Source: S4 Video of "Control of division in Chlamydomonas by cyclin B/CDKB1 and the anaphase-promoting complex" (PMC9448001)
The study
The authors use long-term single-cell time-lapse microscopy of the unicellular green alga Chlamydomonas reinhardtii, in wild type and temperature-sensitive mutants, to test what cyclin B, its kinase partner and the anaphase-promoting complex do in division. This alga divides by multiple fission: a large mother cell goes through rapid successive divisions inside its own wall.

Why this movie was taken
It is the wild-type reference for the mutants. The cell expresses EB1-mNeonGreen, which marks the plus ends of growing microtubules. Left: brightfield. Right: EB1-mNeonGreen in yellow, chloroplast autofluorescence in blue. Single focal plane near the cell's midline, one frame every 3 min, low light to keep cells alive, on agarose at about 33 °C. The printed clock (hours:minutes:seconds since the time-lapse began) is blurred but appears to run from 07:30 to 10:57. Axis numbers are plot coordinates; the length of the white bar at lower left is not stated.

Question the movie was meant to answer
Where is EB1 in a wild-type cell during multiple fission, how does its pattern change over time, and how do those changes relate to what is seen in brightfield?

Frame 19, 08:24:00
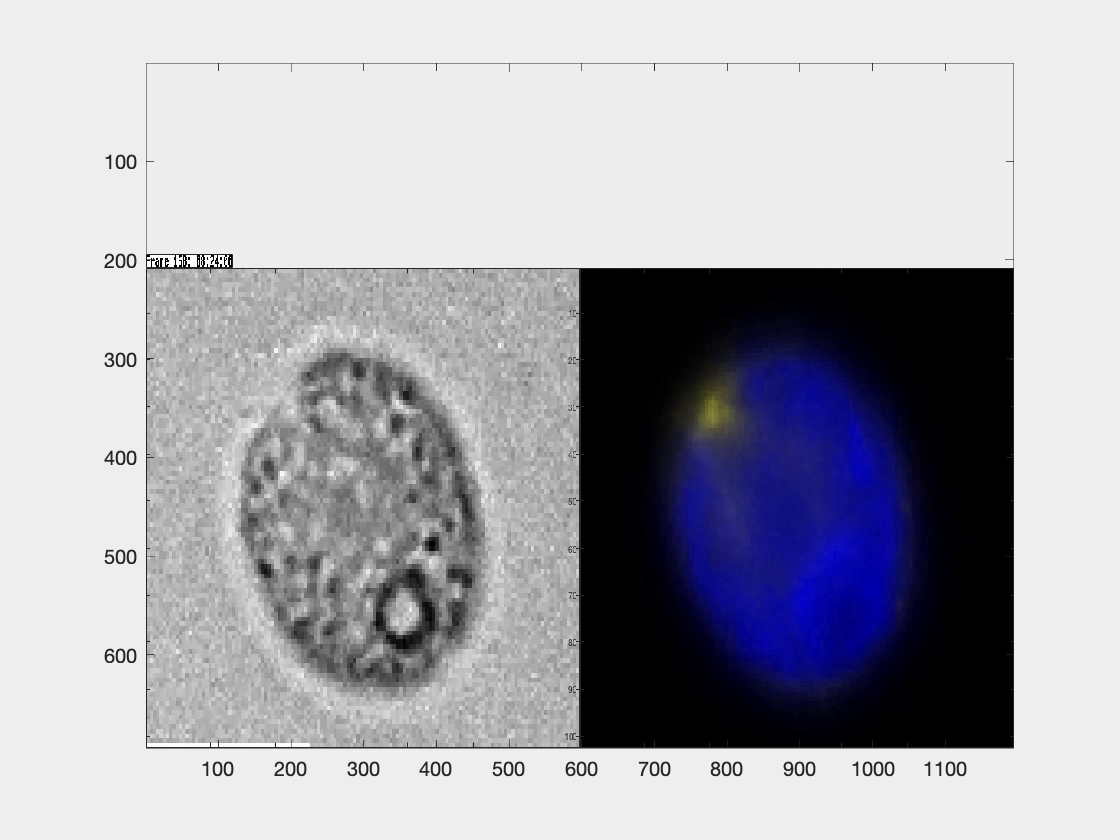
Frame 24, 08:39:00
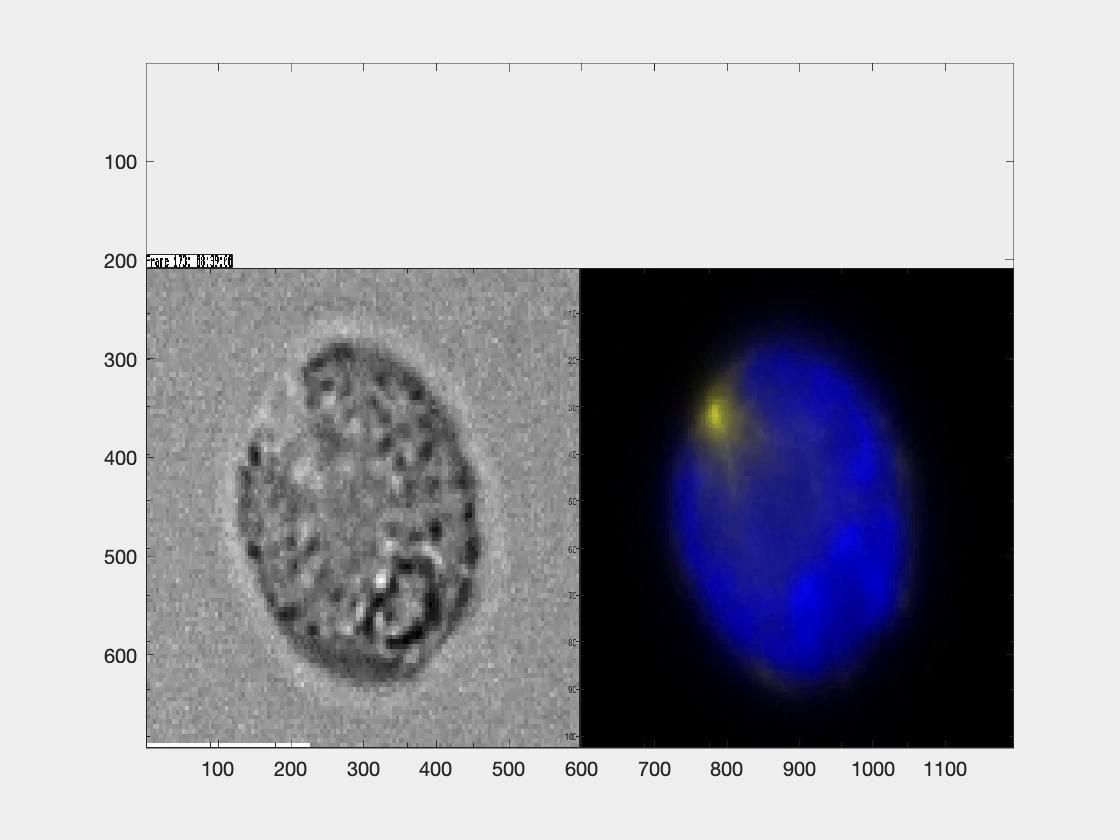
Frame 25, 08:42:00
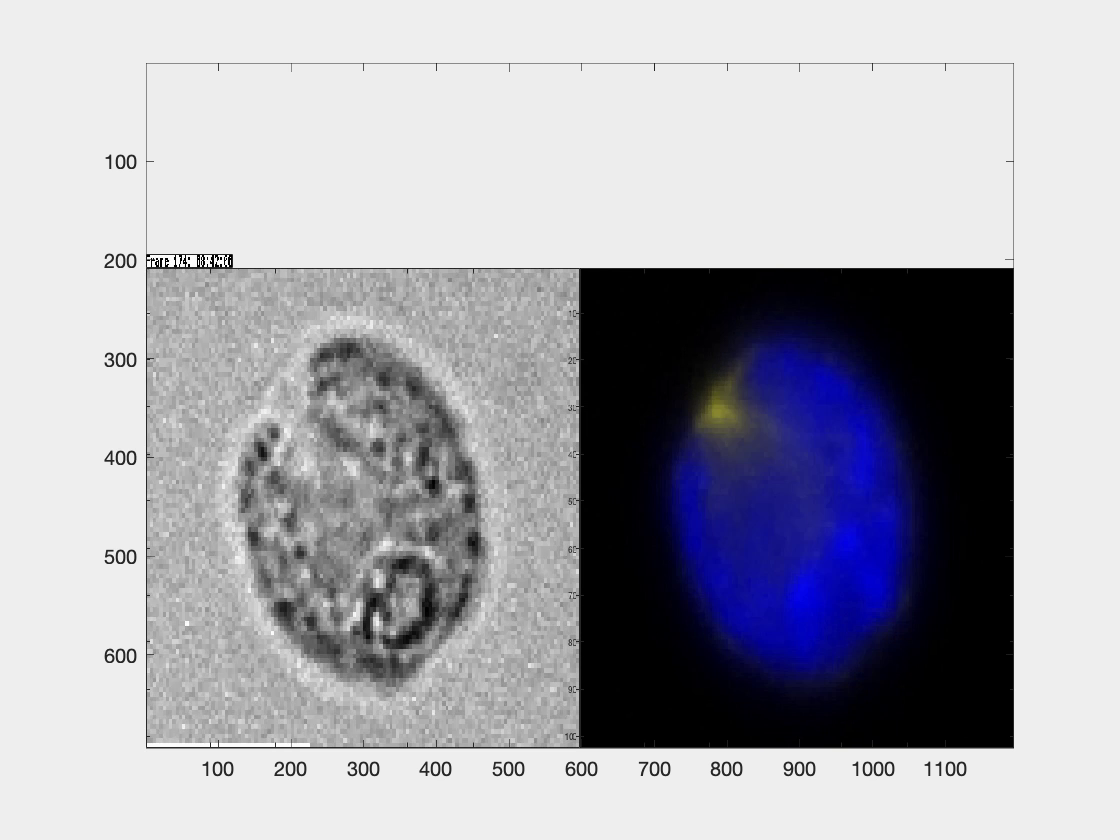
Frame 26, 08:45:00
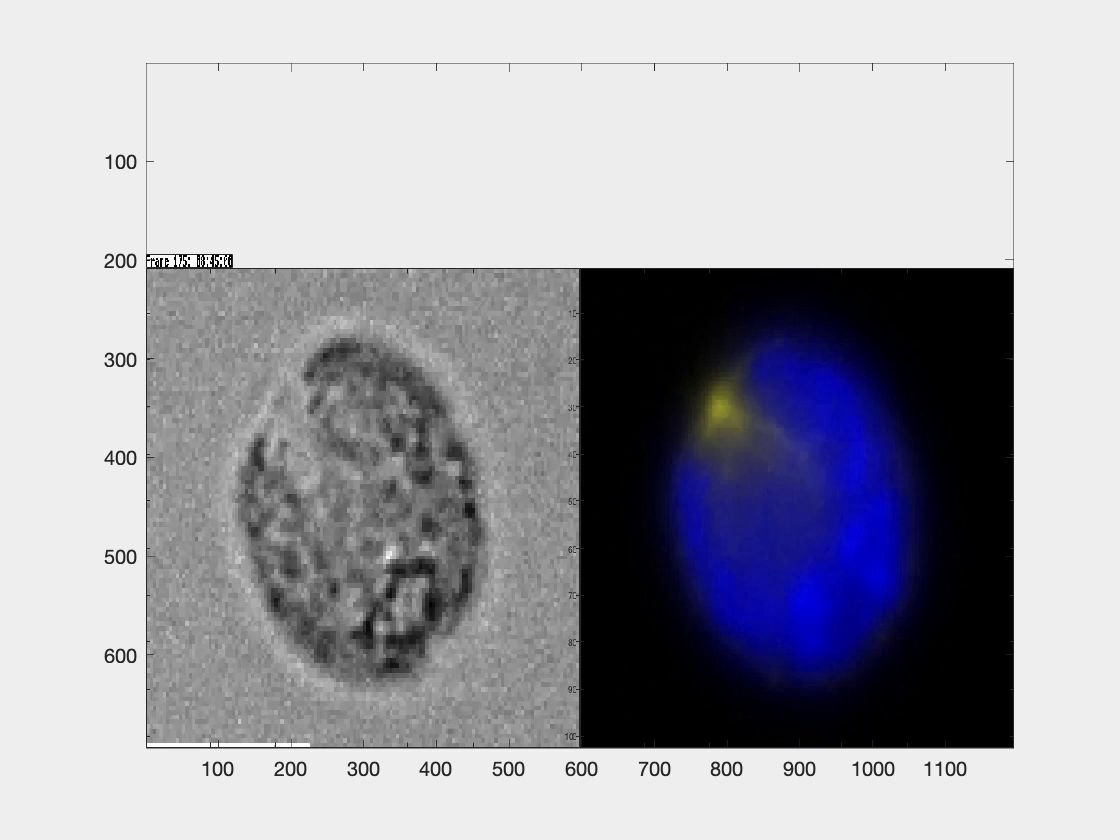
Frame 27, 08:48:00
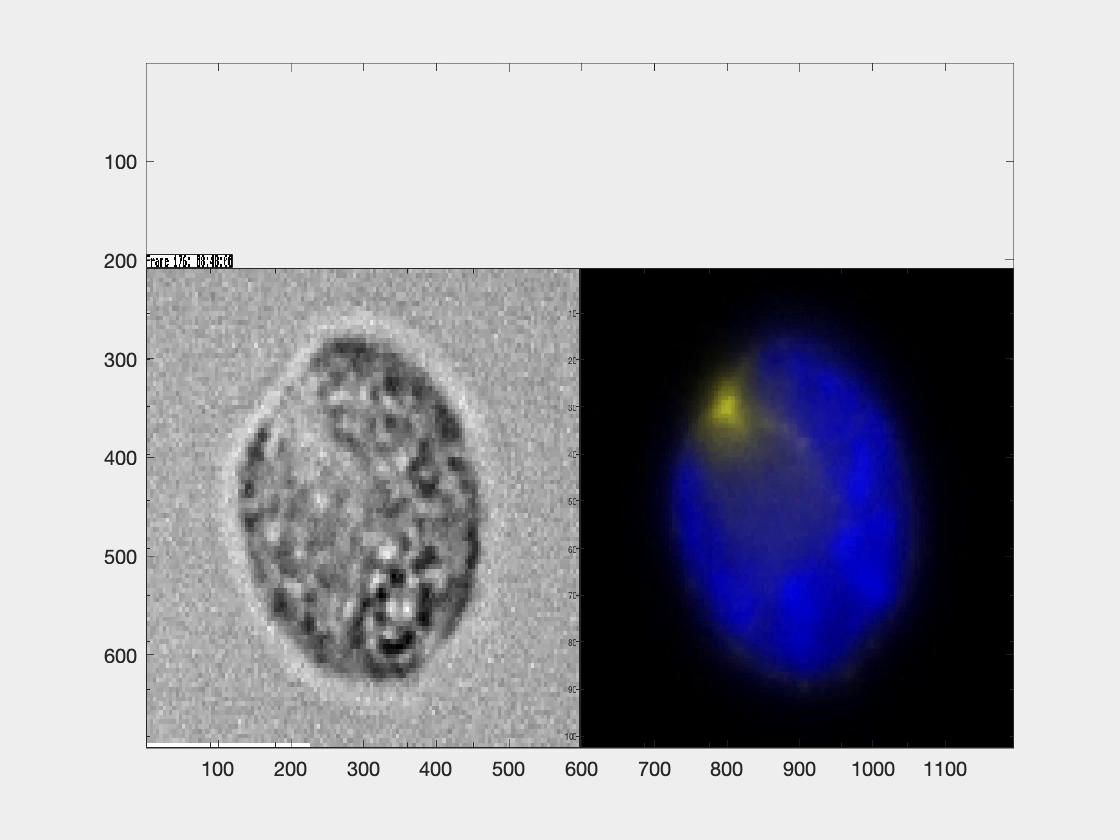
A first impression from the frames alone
EB1 changes from depleted to enriched over the presumed nucleus well before the first spindle, and a haze recurs before the second. Seen: EB1 over the dim mid-cell region is lower than in the basal cytoplasm early on, about equal at 08:24 and about three times it by 08:48, before two poles appear at 08:57 and the spindle-like mass at 09:00. A broad haze again flanks the focus at 09:39, one frame before the second spindle-like masses. Known: Chlamydomonas mitosis is largely closed, with openings at the nuclear poles. Inference: either plus ends increasingly grow over the nuclear surface, or the envelope admits EB1 before spindle assembly. The slow first rise against the quick second one suggests a gradual preparatory step in the first round. Withdrawal of chloroplast from the light path, or focus drift, could produce part of the rise.

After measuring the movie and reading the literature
Pre-division EB1 glow: location over nucleus unproven
In one algal cell the microtubule-tip protein EB1 grew brighter in mid-cell before its first division, but this plane cannot tell around from inside the nucleus, and in 2 of 2 measured cells of a sister movie the nucleus filled sharply only when the spindle formed.

The test this claim needs, an optical stack with a nuclear-envelope marker, does not exist for this cell. Whether the haze is inside or outside the nucleus therefore stays untested here.

Chlamydomonas is thought to build its spindle in a largely intact nucleus (established knowledge), so the moment EB1 enters matters. The first reader saw EB1 rise slowly over the presumed nucleus and proposed growth on the nuclear surface or early admission.

The rise exists in one of one wild-type cell. A dim mid-cell disc fills in; relative to the cell mean, EB1 there goes from 0.70 to 1.85 by frames 26-29. 'Three times' depends on a basal reference that falls as chloroplast moves in. Against its surroundings the disc goes from 0.73 to 0.96: depletion is lost, but enrichment is not shown, except 1.09 in frame 30. When the spindle appears it lies mostly above the disc, so the late haze may be beside the nucleus. Subtraction error might supply a third to just over half of the rise (inference).

The best evidence on entry comes from S9, where CYCB1-GFP marks the presumed nucleus. In two of two cells followed through the spindle, EB1 stays at about 0.8-1.0 of its surroundings for minutes, then reaches 2.8-3.0 at frame 21. Against a slow, one-way entry, earlier transients up to 1.55 fall back; they coincide with a line of EB1 that may lie on the nuclear face. Against complete exclusion, the projected nucleus is brighter than distant cytoplasm, and cell A already reads 1.33 one frame early.

S7 (one cdc27-6 cell) repeats the slow rise. By eye a dark disc precedes its spindle, but the measured disc/ring ratio is 0.92 and then 1.04, so it does not confirm exclusion. S3 and Fig 6 look dim between the poles until the spindle, by eye. Three cycb1-5 cells show haze without mitosis, so haze alone does not signal imminent entry.

The second-round claim is weak: haze is present throughout frames 36-44, rising modestly at the end.

The source paper does not describe the slow rise in the passages read, but its Figs 6 and 12 already show polar EB1 followed by abrupt filling. Figs 8-10, S2 and S7 were not opened. In Dictyostelium, the nearest other paper opened, a true reporter leaks tens of seconds before centrosome duplication.

Verdict: a real, modest redistribution in one cell. Perinuclear build-up with defocus is the likeliest account (about 60%); subtraction and chloroplast movement, or gradual entry, are not excluded.

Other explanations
R1. Chloroplast retreat, nuclear movement and per-frame autofluorescence subtraction make nearly all of it (about 22%). For: EB1 and chloroplast anticorrelate (-0.64 to -0.78) and the basal reference collapses. Against: the slope estimate gives only a third to just over half of the rise; at matched chloroplast level the disc/elsewhere ratio still goes from 0.56-0.83 (frames 1-13) to 1.5-1.8 (frames 27-30). Decisive test (unsubtracted images) not available.

R2. The envelope admits EB1 gradually before the spindle (about 14%). For: main disc/ring reaches 0.96-1.09 in frames 26-30; S7 frame 15 gives 1.04; S9 has transients above 1. Against: in S9, 2 of 2 cells jump at the spindle after ratios mostly at or below 1, and the earlier transients fall back, coinciding with a line of EB1.

R3. Display gain, bleaching or splice (about 2%). Against: within-frame ratios carry the effect.

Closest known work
PMC9448001 (source; opened): nearest. Same marker; Figs 6 and 12 show EB1 at separated poles and then abruptly over the CYCB1 region at spindle formation. Left as new: only the slow mid-cell rise in the half hour before, in one wild-type cell.
PMC10216430 (Dictyostelium; opened in passages): NLS-TdTomato leaks in prophase, about 39 s before centrosome duplication. Same timing question; differs in organism, in using a real permeability reporter, and in scale (seconds, not 30 min).
PMC8834467 (Dictyostelium pore disassembly) and PMC5778756 (microtubule remodelling at mitotic entry in human cells): abstracts only, related themes.
Searches found no other Chlamydomonas paper measuring EB1 at the nucleus before mitosis; an open-access title/abstract search is not exhaustive.

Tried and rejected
Tracking the disc by local EB1 minimum: ran to the search-box edge from frame 19; a fixed disc was used and may leave the nucleus. Brightfield smoothness as nuclear locator: noisy, hints at an apical shift. Basal cytoplasm as reference: rejected, it falls on its own. S7 dark disc as evidence of nuclear exclusion: downgraded, since the off-centre disc/ring measure did not confirm it. S3: judged by eye on a nonlinear colour map. S9 frame 3 (dim GFP, mis-segmented) ignored; cell C output was cut off after a few frames (0.68-0.80) and is not counted. S5 and S8 not opened.

